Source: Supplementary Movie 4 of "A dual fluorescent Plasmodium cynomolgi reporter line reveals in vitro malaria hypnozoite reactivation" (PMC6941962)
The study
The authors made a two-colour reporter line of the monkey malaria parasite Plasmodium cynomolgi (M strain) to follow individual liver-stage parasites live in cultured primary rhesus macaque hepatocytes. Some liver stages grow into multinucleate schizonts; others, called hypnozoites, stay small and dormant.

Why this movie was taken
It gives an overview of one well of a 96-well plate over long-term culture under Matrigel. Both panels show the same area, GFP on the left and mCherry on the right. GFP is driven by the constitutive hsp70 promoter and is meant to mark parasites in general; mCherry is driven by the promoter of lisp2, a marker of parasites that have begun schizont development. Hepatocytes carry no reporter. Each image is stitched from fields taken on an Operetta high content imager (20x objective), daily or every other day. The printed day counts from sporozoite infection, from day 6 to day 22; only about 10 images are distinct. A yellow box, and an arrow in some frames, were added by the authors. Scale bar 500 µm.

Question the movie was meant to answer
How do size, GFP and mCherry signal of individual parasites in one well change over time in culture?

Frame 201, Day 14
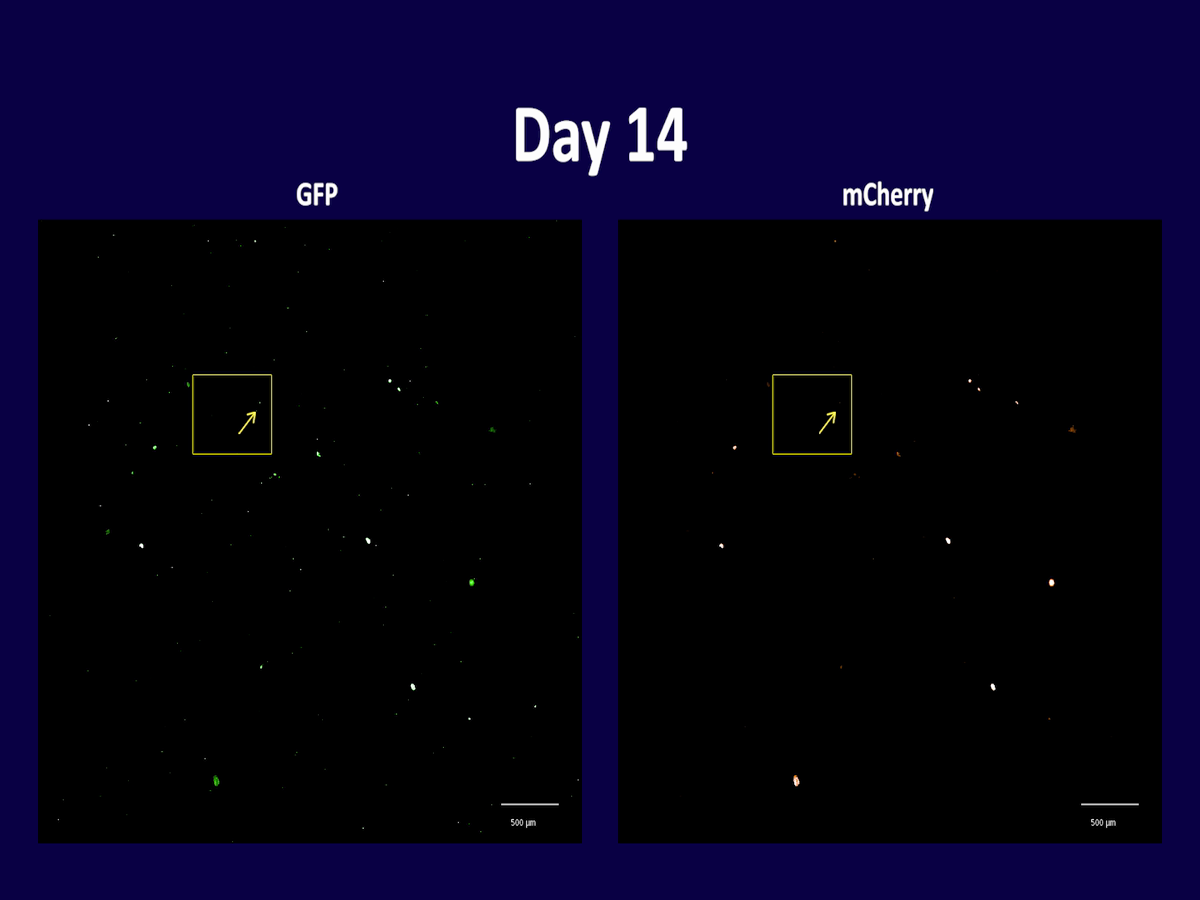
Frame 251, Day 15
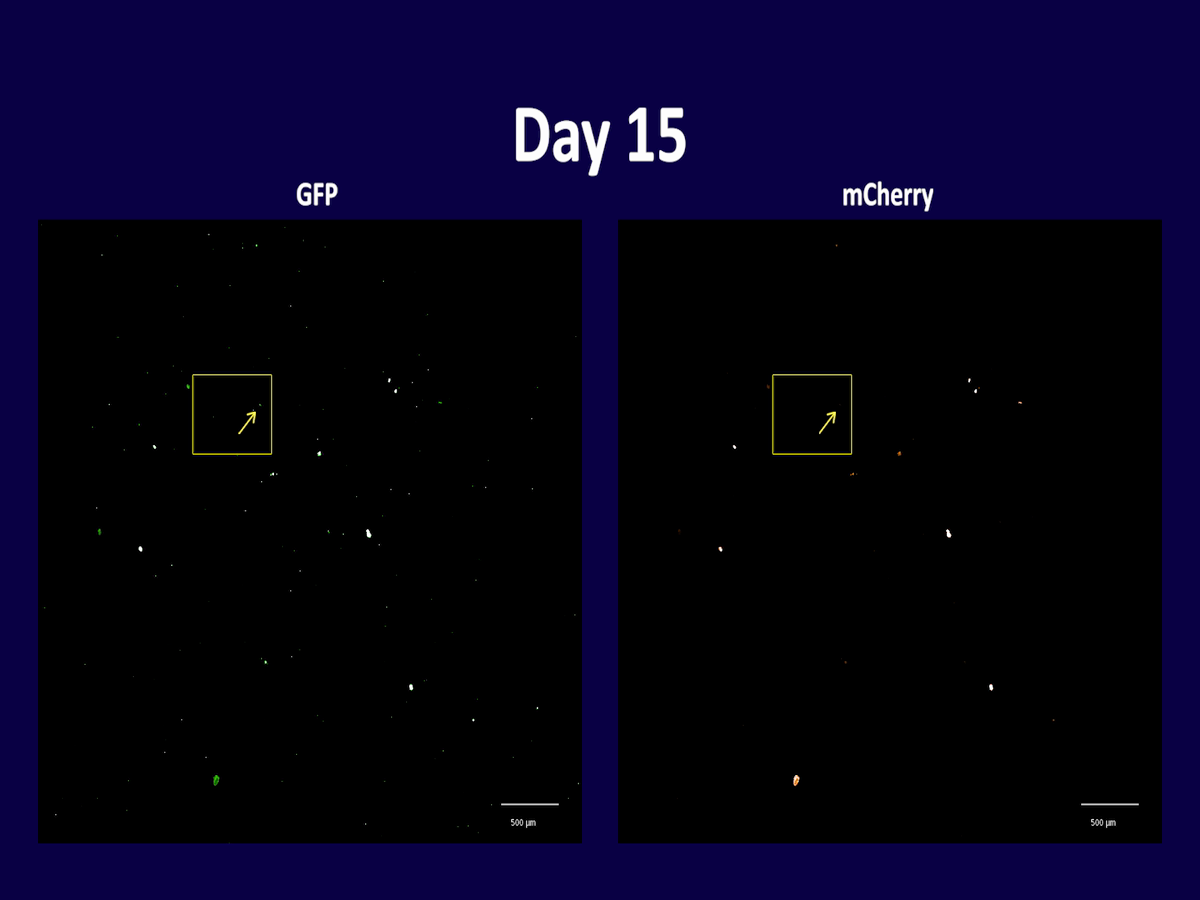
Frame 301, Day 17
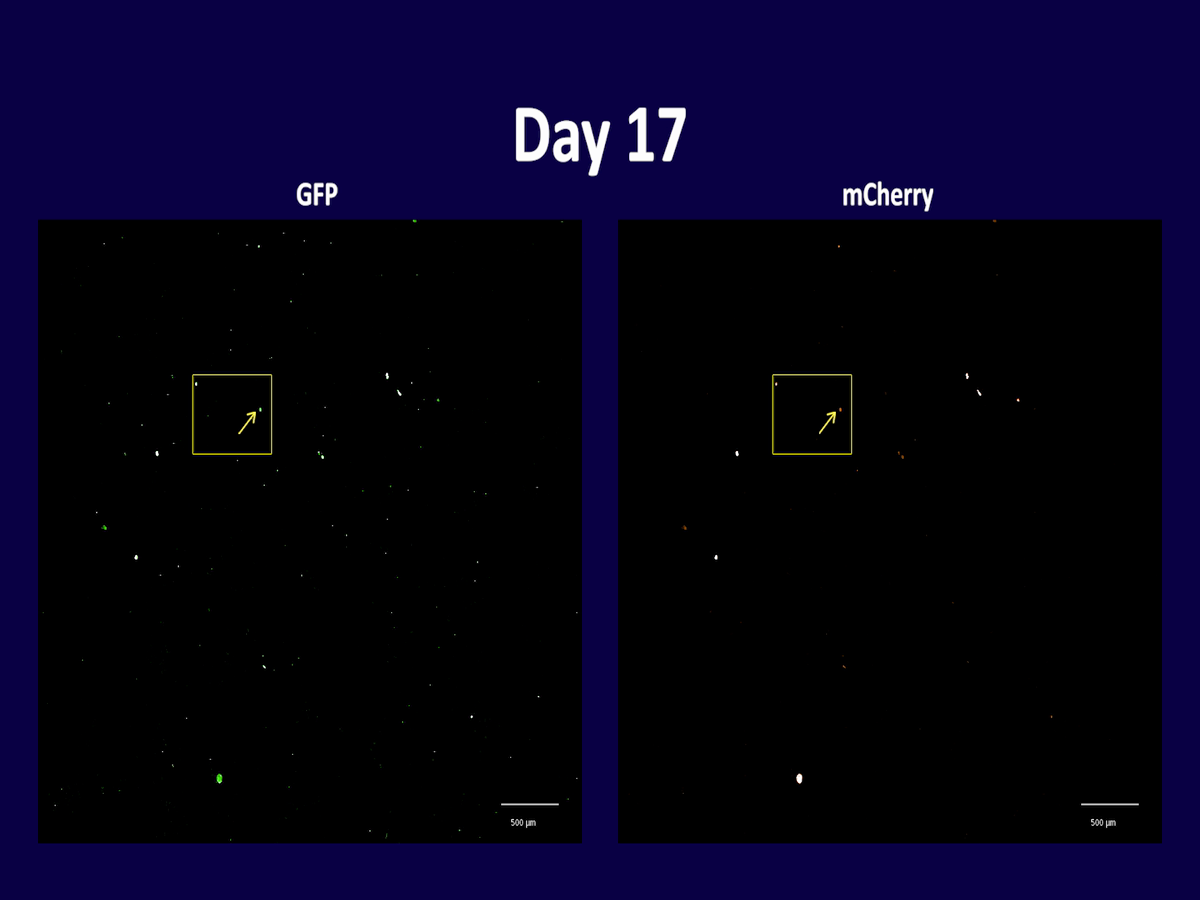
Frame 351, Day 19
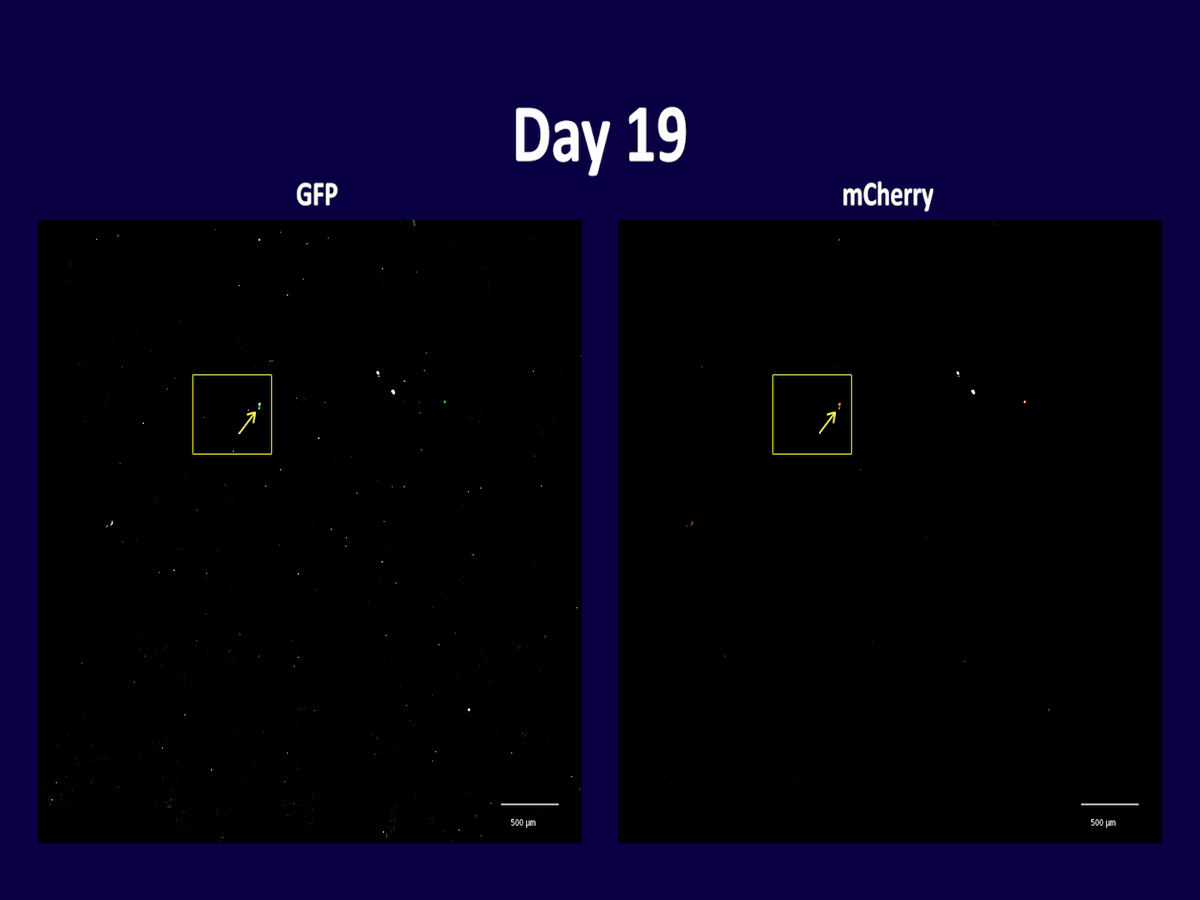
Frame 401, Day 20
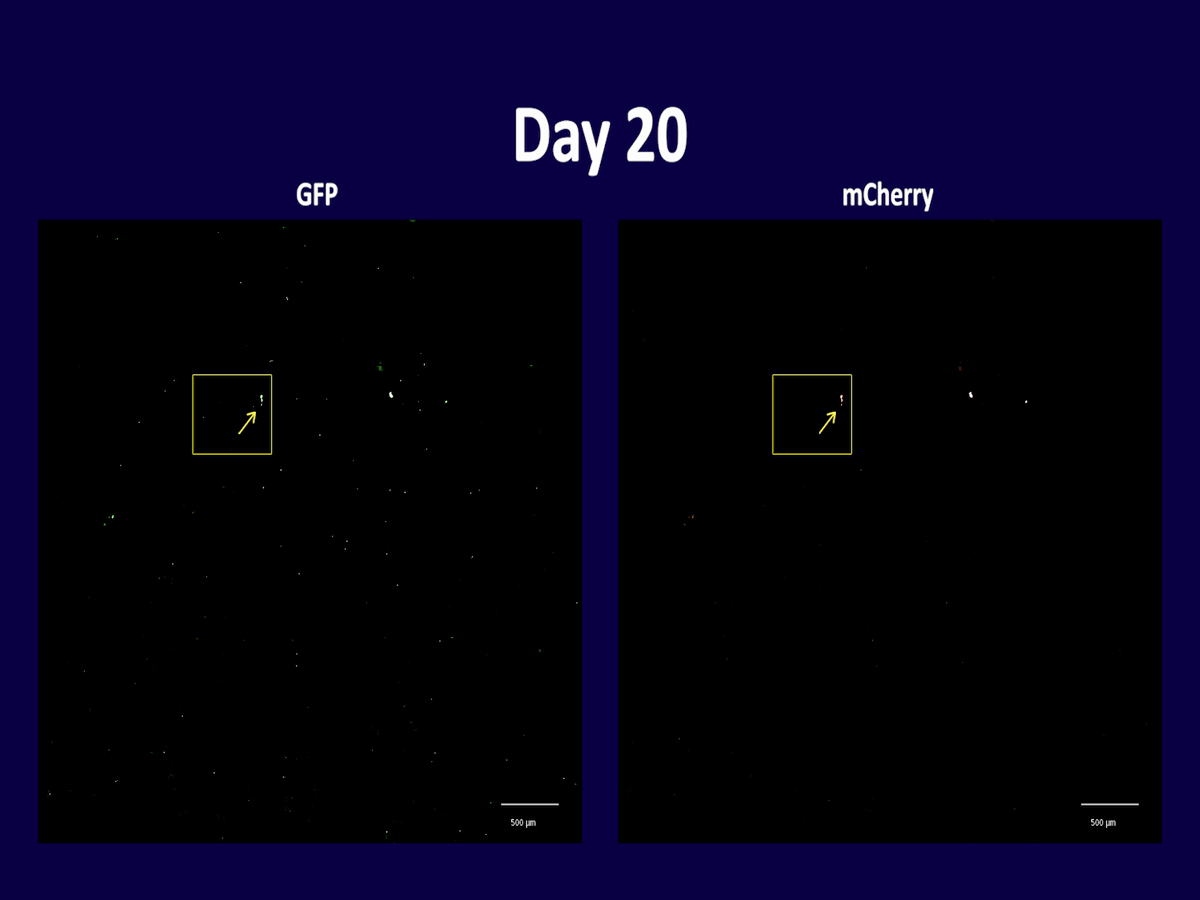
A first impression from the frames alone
A tiny parasite at days 14–15 enters schizont-like growth from day 17, then its two reporters diverge at day 22. Seen: the arrowed parasite is a faint GFP point with barely detectable mCherry at days 14 and 15. Both signals rise from day 17 to day 20. At day 22 the GFP body is larger and rounder while lisp2-driven mCherry is somewhat weaker, although other mCherry-positive parasites to the right of the box kept or gained signal. Known: lisp2 marks schizont development and hypnozoites can resume growth. Inference: this is probably hypnozoite reactivation, which the arrow suggests the authors were showing. The less expected part is the late split between the reporters, which could mean that lisp2 promoter activity is a pulse that peaks early in reactivation, that growth has stalled, or that the body is out of focus in one channel.

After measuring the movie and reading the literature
Waking dormant parasite; late reporter split is unreliable
The arrowed speck is the dormant malaria parasite whose awakening and budding the paper itself reports, and the apparent late drop in its red signal comes from one parasite and hangs on one unusually bright day-20 image.

What cannot be tested comes first. The movie gives display colours of one parasite, about 20 pixels wide in area, once per day. There are no raw intensities, focus stacks or nuclear counts, and no other movie carries both reporters through liver development. So the cause of any late difference between reporters is open.

What is seen is clear. The arrowed parasite is a tiny GFP point at days 14-15 with mCherry just above background, and both signals climb from day 17. It is oval at day 17, two-lobed at day 19, a chain at day 20, and at day 22 a large body with separate pieces, in both channels.

That sequence is the paper's own result. Figure 4a shows this parasite (1 of 1 match), with the same dumbbell, pieces and mCherry-negative neighbour, and the authors describe a hypnozoite that reactivates, matures and buds merosomes. They mark first faint mCherry at day 12, so 'from day 17' is late. Dormancy and merosome identity are their inferences; the movie alone does not prove them.

The supposedly new part is the split at day 22. In displayed values mCherry falls 18% from day 20 while GFP rises 17%; the fall holds at five of five thresholds. But the mCherry/GFP ratio is 0.71 at day 19, 0.97 at day 20, 0.68 at day 22: one image stands out, and from day 19 to day 22 both signals rise. A rough inversion of the colour table agrees on the outlier (0.65, 0.91, 0.56), though it makes the fall larger, 28%, and leaves day 22 a little below day 19.

Evidence against a simple display explanation: of three other tracked bodies, none spikes in total mCherry at day 20 and none falls by 18% afterwards, and acquisition times were constant. So day 20 is not a well-wide scaling error; local focus or a compact, thick shape is possible but untested.

The authors' plot helps. One reactivated parasite in Figure 4c fits this one in size and sampling days; its mCherry reads about 280, 200 and 220 at days 19, 20 and 22. It dips where the movie peaks and does not fall at day 22. This match is my inference, and my eye estimate of day-22 area is below the plotted one.

I conclude: known reactivation ending in budding (about 95% for identity), and a reporter split that is probably not a promoter pulse (about 70% for one bright image plus shape change). LISP2 protein is reported to rise through maturation, and mCherry persists in primary merosomes. What remains is a flat mCherry curve, plotted but undiscussed.

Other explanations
1. lisp2 promoter pulse peaking early in reactivation, about 7%. For: displayed mCherry falls 18% (28% inverted) at d22. Against: one interval of one parasite; not in the best-fitting plotted curve; mCherry stays visible in primary merosomes (text; Fig. 2). Day 20 is just before budding, not early.
2. Stalled or weak development, about 13%. For: the triangle curve has low, flat mCherry and area slips from about 1800 to 1600 µm². Against: Fig. 4a shows a larger body with pieces, and the authors call it fully mature.
3. Focus offset between channels at day 22, about 5%. Against: the Fig. 4a day-22 mCherry image is sharp and matches GFP. Not testable without z-stacks.
4. A different parasite from the day-14 point, under 5%. Against: position continuity d12-d22 and Fig. 4a. Identity before day 12 is weaker in the movie: at day 8 one pixel near this site is lit in both channels, gone in mCherry at day 10. I cannot assign it; the authors excluded parasites that expressed mCherry before day 10.

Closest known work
Nearest: PMC6941962 (source, opened): same parasite, same reactivation, mCherry curves plotted. Left as new: only the undiscussed d20-22 difference between reporters, in 1 parasite, which I judge unreliable.
PMC6542585 (opened, passages): LISP2 protein marks developing P. cynomolgi and P. vivax liver stages, its expression increases to full maturation, and LISP2-positive forms after drug clearance are read as reactivation. Differs: fixed antibody staining of populations, not a promoter reporter in one tracked parasite.
PMC9418049 (opened, passages): secondary P. vivax schizonts from activated hypnozoites in humanised mice; fixed tissue, no reporter track.
PMC3554669 (abstract opening only, not opened): earlier fluorescent P. cynomolgi line for live hypnozoite imaging.
Five searches showed no late lisp2 reporter decline in titles and abstract openings.

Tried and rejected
Compression noise as cause of the d20-22 change: rejected, stable within holds. Threshold choice: rejected for mCherry, 5 of 5; for GFP 4 of 5. Well-wide brighter mCherry at day 20: not supported, 0 of 3 bodies spike in total, though body B does brighten per pixel in both channels; small GFP dots show no day-20 rise (282 against 309 and 316). Linearising the lookup table: same day-20 outlier, fit too poor for exact numbers. Diamond curve as this parasite: rejected, too large at d17-22. Movie 3 as control: no mCherry. Figure files could not be read by script, so figure areas and plotted values are by eye.

